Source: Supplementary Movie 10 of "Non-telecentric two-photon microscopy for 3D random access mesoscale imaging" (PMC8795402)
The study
The authors modify the laser path of a two-photon microscope to enlarge its field of view, add a fast electrically tunable lens to change focal depth, and test it on zebrafish, mouse and fruit fly nervous systems.

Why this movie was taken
To try multi-plane imaging with optogenetics in a dissected first-instar Drosophila larva. All neurons express GCaMP6s (brighter when calcium rises); olfactory sensory neurons also express CsChrimson, activated by 2 s flashes of 587 nm light. One of the two olfactory nerves was cut. After a title card, six columns appear to be the six planes, about 15 µm apart, together covering both brain hemispheres; depth order is not stated. Top row: grey fluorescence. Bottom row: background-subtracted, false-coloured change (the legend says left and right, but the frames show top and bottom). nTC1 1.2 mm configuration, 170 x 340 pixels per plane, 0.98 volumes per second; average of 10 stimulus repeats, looped 6 times. No clock or scale bar is visible in the frames supplied.

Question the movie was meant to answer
Does fluorescence change in the brain when olfactory sensory neurons are light-activated, and if so in which planes, where and when?

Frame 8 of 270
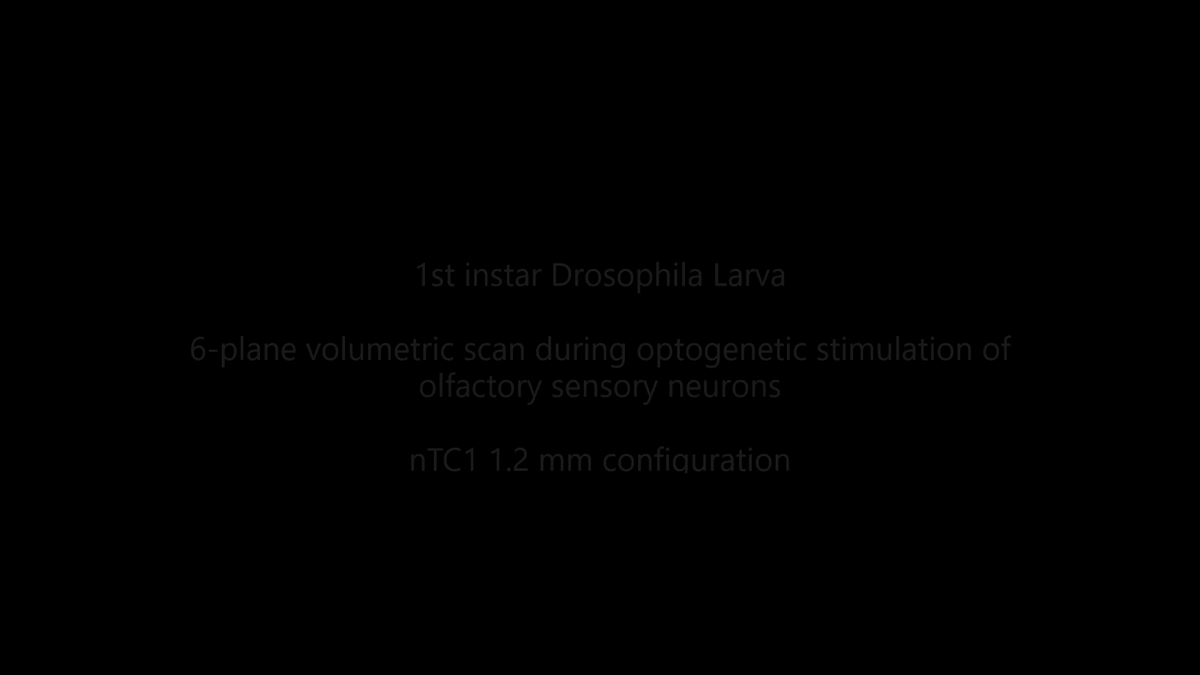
The system is the olfactory pathway of a first-instar fly larva, dissected so the brain can be imaged. From other work, each side of the head has 21 olfactory sensory neurons in the dorsal organ, whose axons run through the antennal (olfactory) nerve to glomeruli in the larval antennal lobe, almost all on the same side. There they release acetylcholine onto projection neurons, which carry the signal to the mushroom body calyx and lateral horn, while local neurons shape the output (PMC4930330).

Here light replaces odour. CsChrimson, a light-gated cation channel, should depolarise the sensory neurons during each 2 s flash, and GCaMP6s in all neurons should brighten wherever calcium rises. With one nerve cut, the hemisphere that lost its input serves as an internal control: sensory drive should favour the intact side, whereas stimulation light leaking into the detector should not respect the cut. Crossing connections could still carry some activity over. At about one volume per second, and with a slow indicator, sensory and projection neuron responses will probably merge in time.

The brain's state cannot be read yet: this frame is only the title card, fading in and naming the larva and the stimulation, with no tissue in view, so it gives neither resting calcium nor a response.

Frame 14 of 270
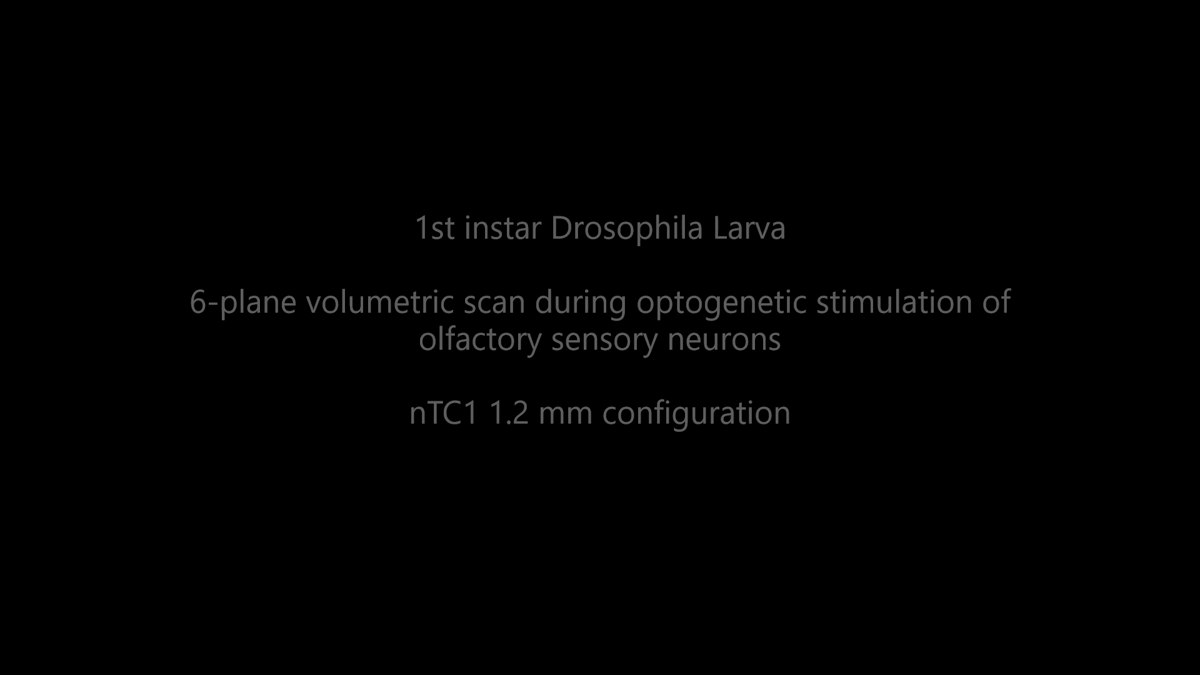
The larval brain is still out of view, so nothing can be said about its calcium or its response to light. The title text only fades in and rises, and that brightening is not GCaMP6s fluorescence.

When the tissue appears, the resting pattern should be read first. In insect brains generally, neuronal cell bodies form an outer rind around a neuropil core of axons, dendrites and synapses, so a sensory-driven calcium rise would be expected mainly in the core, at the antennal lobe. Because the movie averages ten repeats, spontaneous activity unrelated to the flash should be reduced about threefold, favouring whatever is locked to the stimulus. That includes any response to the light itself, since larval photoreceptors might also detect it, so timing alone will not prove an olfactory origin.

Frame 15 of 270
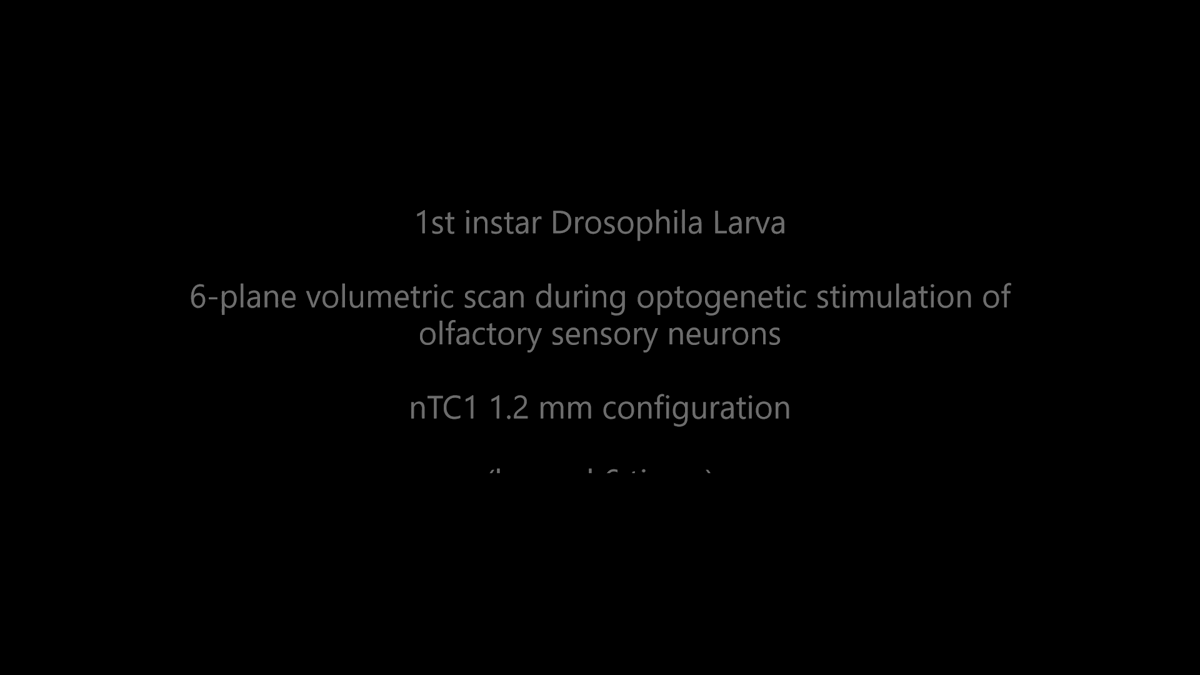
The larval brain is still not in view, so neither the olfactory neurons nor their targets can be assessed. Only the title card has advanced, with a last line starting to appear that seems to be the "looped 6 times" statement.

That line limits what can be said about the neurons later. The six loops replay one averaged response, so a calcium rise that recurs in each loop is not evidence that the circuit responds reliably. Nor can the movie show whether sensory neurons adapt, or their synapses depress, from one flash to the next, because the ten real repeats have been merged. A large spontaneous burst in one repeat could also still leave a trace in the average.

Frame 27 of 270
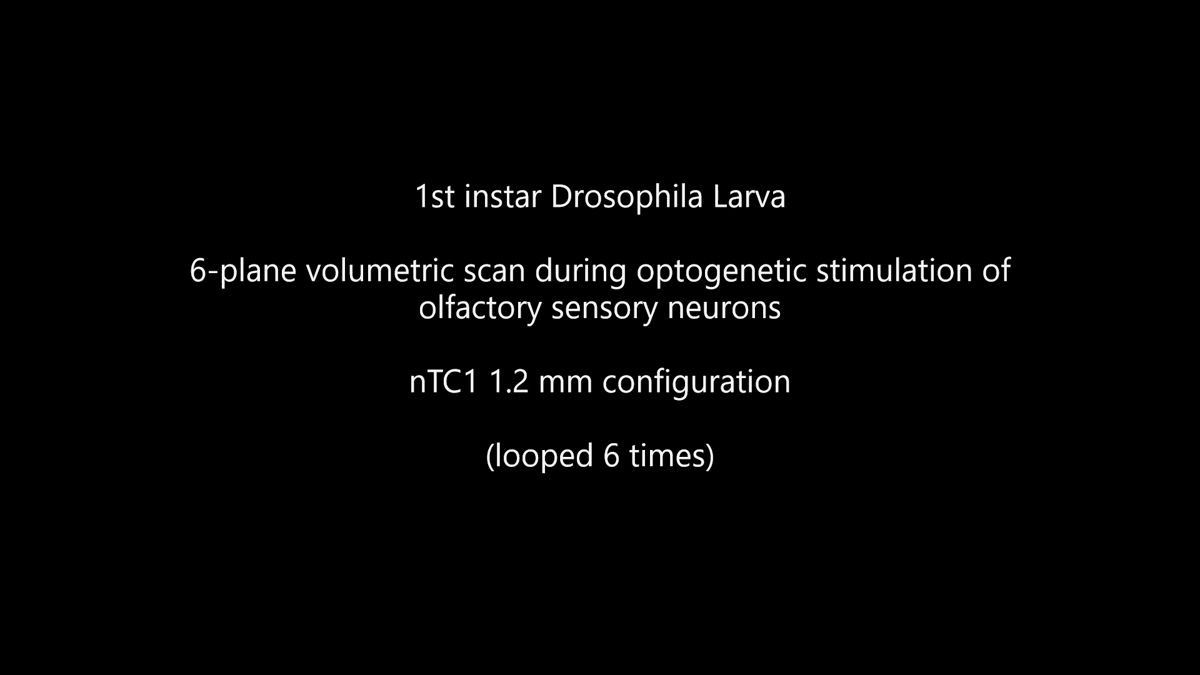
The larval brain is still out of view, so this interval tells us nothing about its calcium or its response to the flash. The completed title card only confirms the earlier reading of "looped 6 times".

The first note treated the cut-nerve side too simply as having lost its input. Cutting the nerve separates sensory axons from their cell bodies, but the stumps and their terminals stay in the antennal lobe. In other fly neurons, severed axons can survive for hours before degenerating. If the stumps still carry CsChrimson and the flash reaches the brain, they could be depolarised directly and release acetylcholine. A response on both sides would therefore not rule out sensory drive, while a one-sided response would suggest that the stumps are silent or poorly lit, or that the flash acts mainly on the sensory cell bodies outside the brain.

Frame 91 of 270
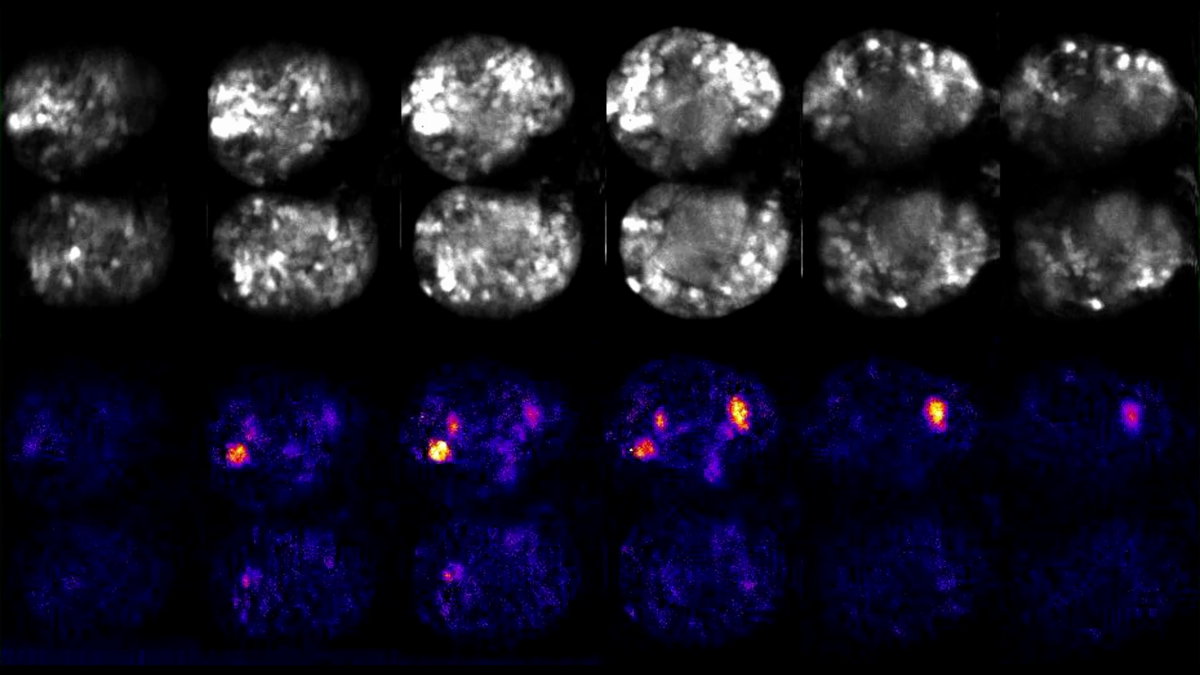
Odour-pathway neurons in one brain hemisphere are now carrying high calcium, and the pattern looks like sensory drive passed along a relay. A compact GCaMP6s focus near one end spans planes four to six and is probably the antennal lobe. Two foci near the opposite end, in planes two to four, would fit projection neuron terminals in the mushroom body calyx (the stronger one, nearer the midline) and lateral horn. Fainter signal between them may be connecting axon tracts, and an elongated signal reaching toward the midline in planes three and four could be mushroom body lobe or crossing fibres. The second note's expectation of a rise mainly at the antennal lobe was therefore too narrow.

The other hemisphere shows a weaker spot in planes two and three mirroring the calyx-like focus, and only a trace mirroring the antennal-lobe-like focus in planes four and five, less than a tenth above rest against roughly a third on the responding side. It is probably the cut side, with largely silent stumps and perhaps some crossing input. Such compact, one-sided foci argue against light leak. The unsubtracted fluorescence shows the expected bright cell-body rind around dimmer neuropil. With one tissue frame, onset and order remain unknown.

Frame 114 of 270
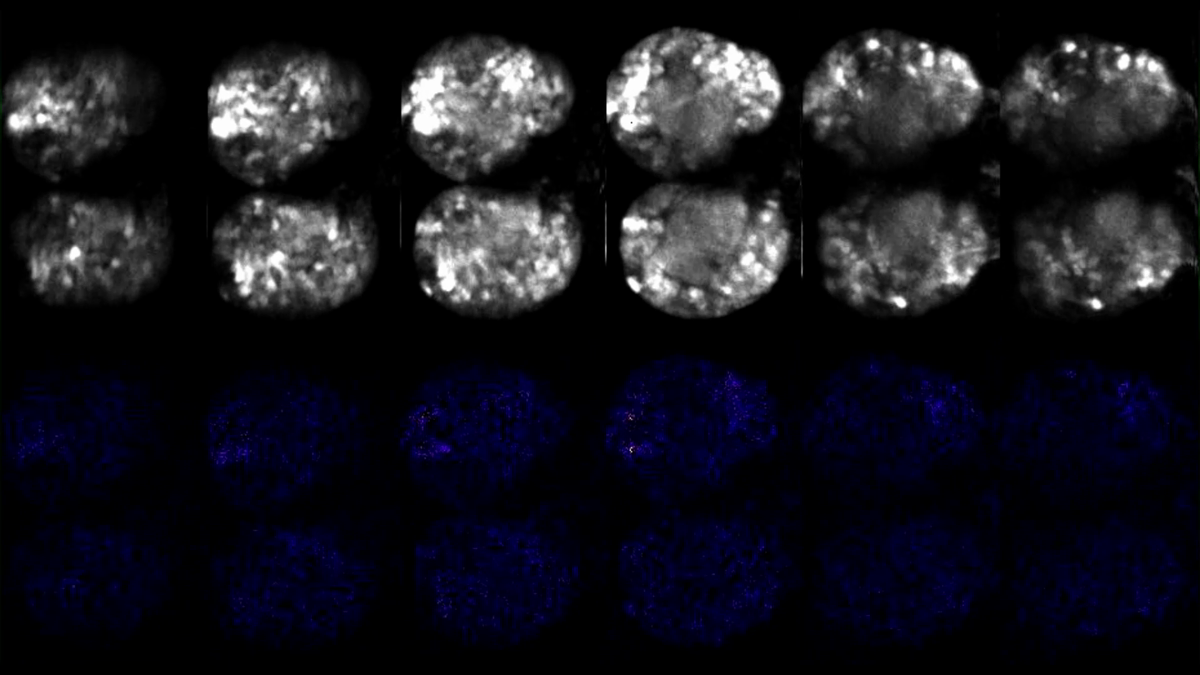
The olfactory pathway reaches its calcium peak and then returns almost to rest. On the strongly responding side, the antennal-lobe-like, calyx-like and lateral-horn-like foci brighten together, GCaMP6s fluorescence roughly doubling in the brightest lobe and calyx planes, and at the peak thin curved processes join them in plane four, probably axon tracts. This strengthens the relay reading. The foci stay near peak for about four volumes, then fade without spreading, with a time constant near 4 s. That fits a flash ending near the peak, followed by calcium clearance and slow unbinding from GCaMP6s, so firing may have stopped well before the signal vanished. The fall has a small order: within plane four, the calyx-like and lateral-horn-like foci reach half-peak about 0.8 s before the lobe, so downstream activity probably ends sooner. In other larvae, a GABAergic neuron feeds mushroom body output back onto the calyx (PMC3988396) and could contribute.

The other hemisphere peaks at about the same time. Its calyx-like spot rises about half as much as its counterpart, but its lobe-like spot in planes four and five only about a fifth as much, so sensory drive is more one-sided than calyx activity. Both spots decay faster even relative to their own peaks, so a smaller start does not fully explain it. The same foci rise in the unsubtracted fluorescence while the tissue shifts by less than one pixel, which argues against movement creating them.

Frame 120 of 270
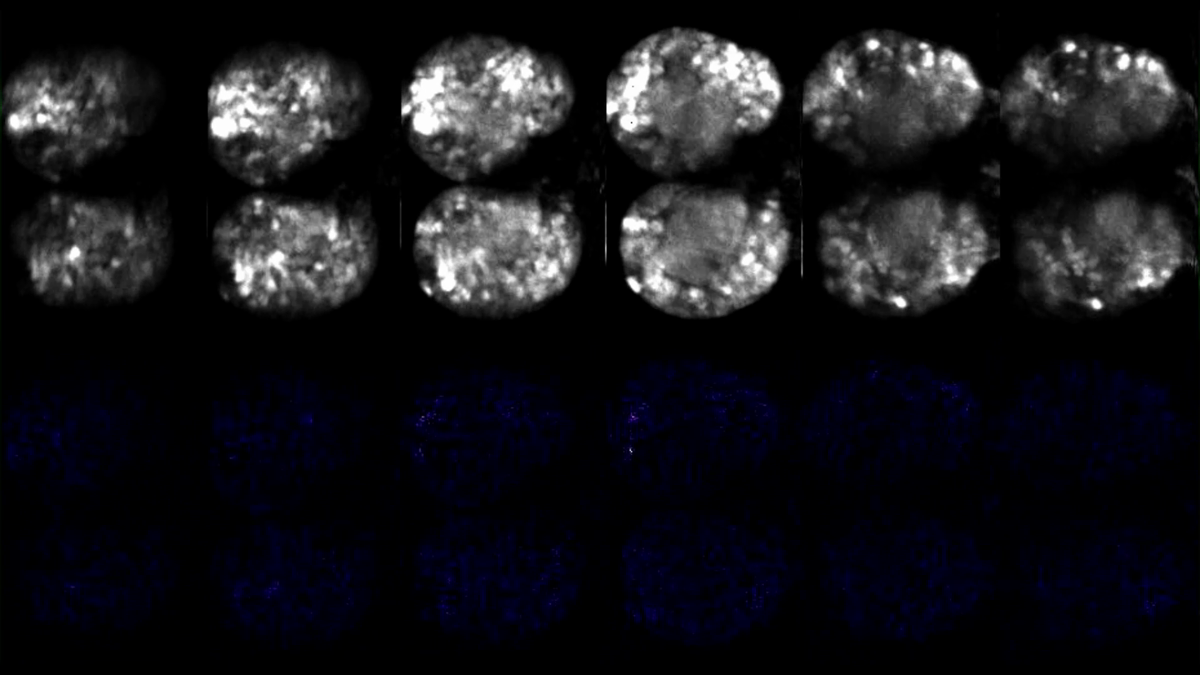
The olfactory pathway finishes returning to rest and stays there. The last calcium in the antennal-lobe-like focus (planes four to six) and the calyx-like and lateral-horn-like foci (planes two to four) was already within a few per cent of rest, and it slips into flicker, with a trace lingering briefly in the lobe of plane four. The sensory-driven neurons have probably stopped firing, leaving pumps and buffers to clear the last calcium as GCaMP6s releases it. The subtracted signal dims abruptly across both hemispheres at the start, but the unsubtracted fluorescence has no such step. The last four volumes probably serve as the baseline, so this dimming is not a neuronal event.

Neither hemisphere shows a rebound or a late response. No focus falls clearly below its final level in the unsubtracted fluorescence, but if these volumes define rest, a slow inhibition shared by all of them would be hidden.

A few specks persist in planes three and four over the brightest cell bodies, which are at or near the display ceiling. They are probably detector noise rather than sustained firing. One lies at the edge of the calyx-like focus, but that focus also spread through dimmer neuropil, so it does not depend on such cells.

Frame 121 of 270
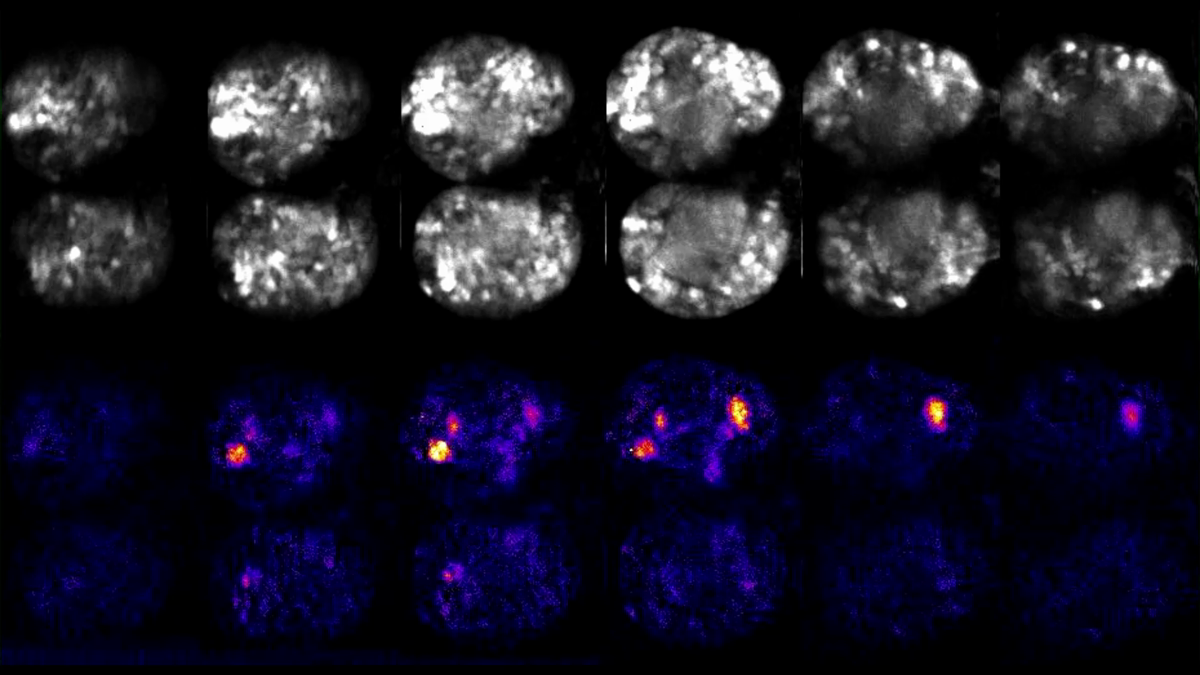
The olfactory pathway shows strong calcium one frame after rest, in exactly the state in which the tissue first appeared. The averaged trial is therefore replaying from its start, and this one-frame step is a join, not a measure of how fast the neurons switch on. The antennal-lobe-like focus (brightest in planes four and five), the calyx-like focus (planes two to four) and the lateral-horn-like focus are already active together. A synaptic relay takes milliseconds, too fast to resolve at about one volume per second.

This opening volume seems to catch the rise in progress. Relative to the peak seen in the first pass, calcium stands at about 60 to 80% in planes two and three, half in plane four, and 30 to 40% in planes five, six and one, much the same on both sides. The planes are imaged in turn, so this probably reflects when each was scanned as CsChrimson drove the sensory neurons, and not the order in which brain regions responded.

A fainter elongated signal lies nearer the midline in planes three and four, with weak haze opposite it in the other hemisphere. It could be mushroom body lobes receiving Kenyon cell output, or crossing fibres. The other hemisphere otherwise shows mainly its small calyx-like spot. A faint band outside the tissue may be leaked flash light, so diffuse haze deserves caution.

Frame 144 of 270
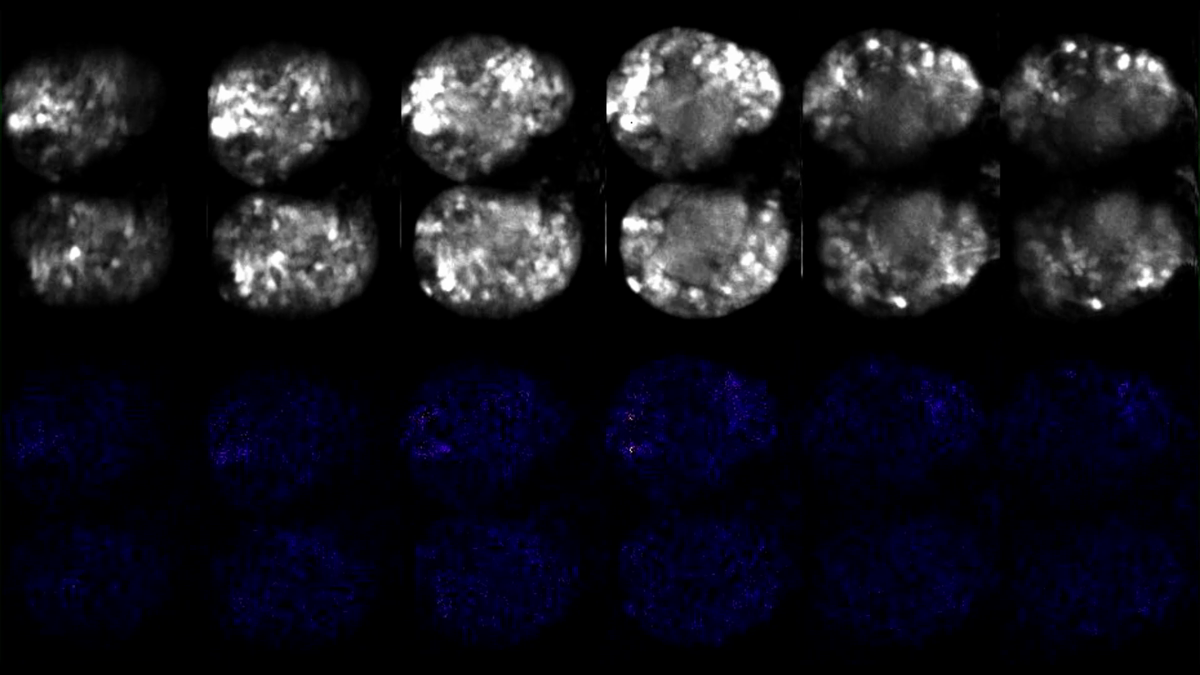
The olfactory pathway climbs from its partly risen opening state to a peak, then winds down over a longer period. On the responding side, calcium nears its peak by the second volume and holds through about the fifth, then needs roughly three more volumes to fall to half. The antennal-lobe-like focus again outlasts the calyx-like focus. Part of that gap between planes reflects scan timing, but it remains within plane four and with saturated cells left out. Sensory terminals may keep driving the lobe while projection neuron terminals adapt or meet inhibition. The elongated signal toward the midline fades about as late as the lobe, so not every downstream structure ends early.

The stray band outside the tissue is steady until the peak, weakens in the fifth volume and is gone in the sixth, just as the fall sets in. If it is flash light, the remaining decay happens after stimulation and largely reflects calcium clearance and GCaMP6s kinetics. It lasts longer than one 2 s flash, perhaps because the repeats were not perfectly aligned.

In the other hemisphere, the calyx-like spot seems to lead the faint antennal-lobe-like spot, but the planes holding each spot stand at similar fractions of their peak on the responding side too. Scan timing can explain this, so there is no sign that the calyx responds first. Both fade sooner than on the responding side.

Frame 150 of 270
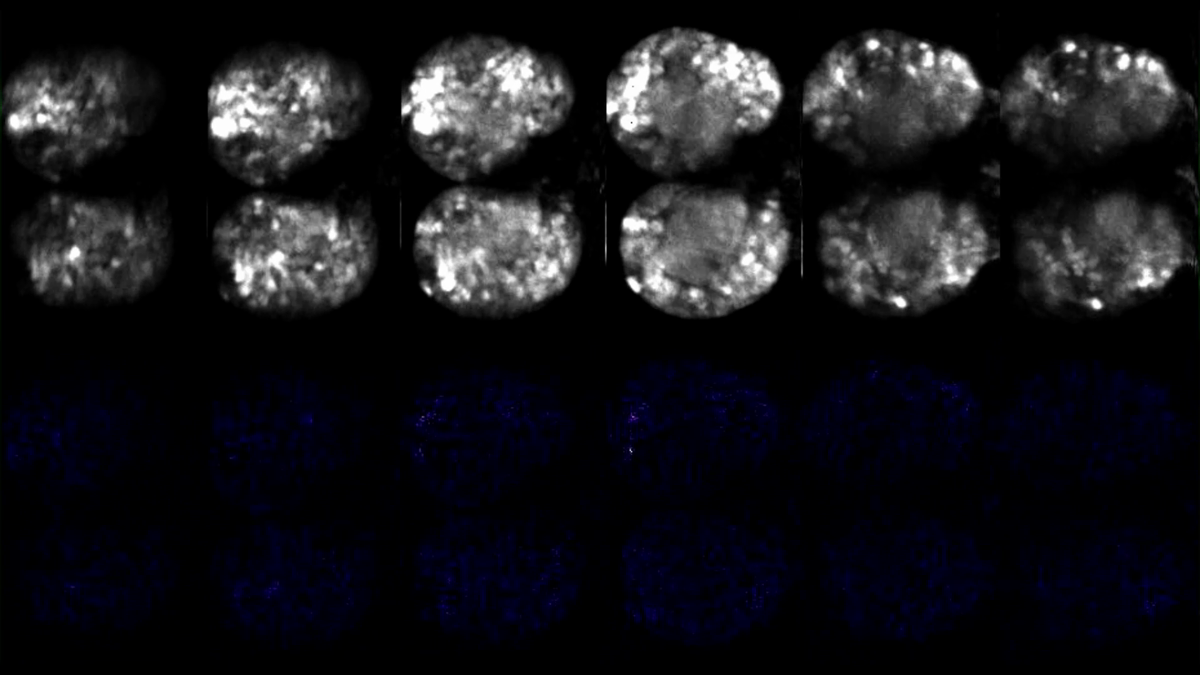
The olfactory pathway loses its remaining stimulus-locked calcium and settles at rest, as it did before. On the responding side, the antennal-lobe-like focus (planes four to six) and the calyx-like focus (planes two and three) leave only faint traces, slightly longer in the lobe of plane four and the calyx-like area of plane three, and these sink into flicker while the other hemisphere stays at background. Calcium clearance and GCaMP6s unbinding would explain this without continued firing. The initial brain-wide dimming again belongs to the subtraction, because the unsubtracted fluorescence declines smoothly through it. Some volumes are shown twice, so the traces are briefer than they look.

Both regions reach background at about the same time, so the extra second or so of lobe activity seen around half-peak does not persist as a longer tail. The specks over the brightest cell bodies in planes three and four outlast the response, which fits noise better than sustained activity. As a replay of the averaged trial, this does not independently confirm the decay.

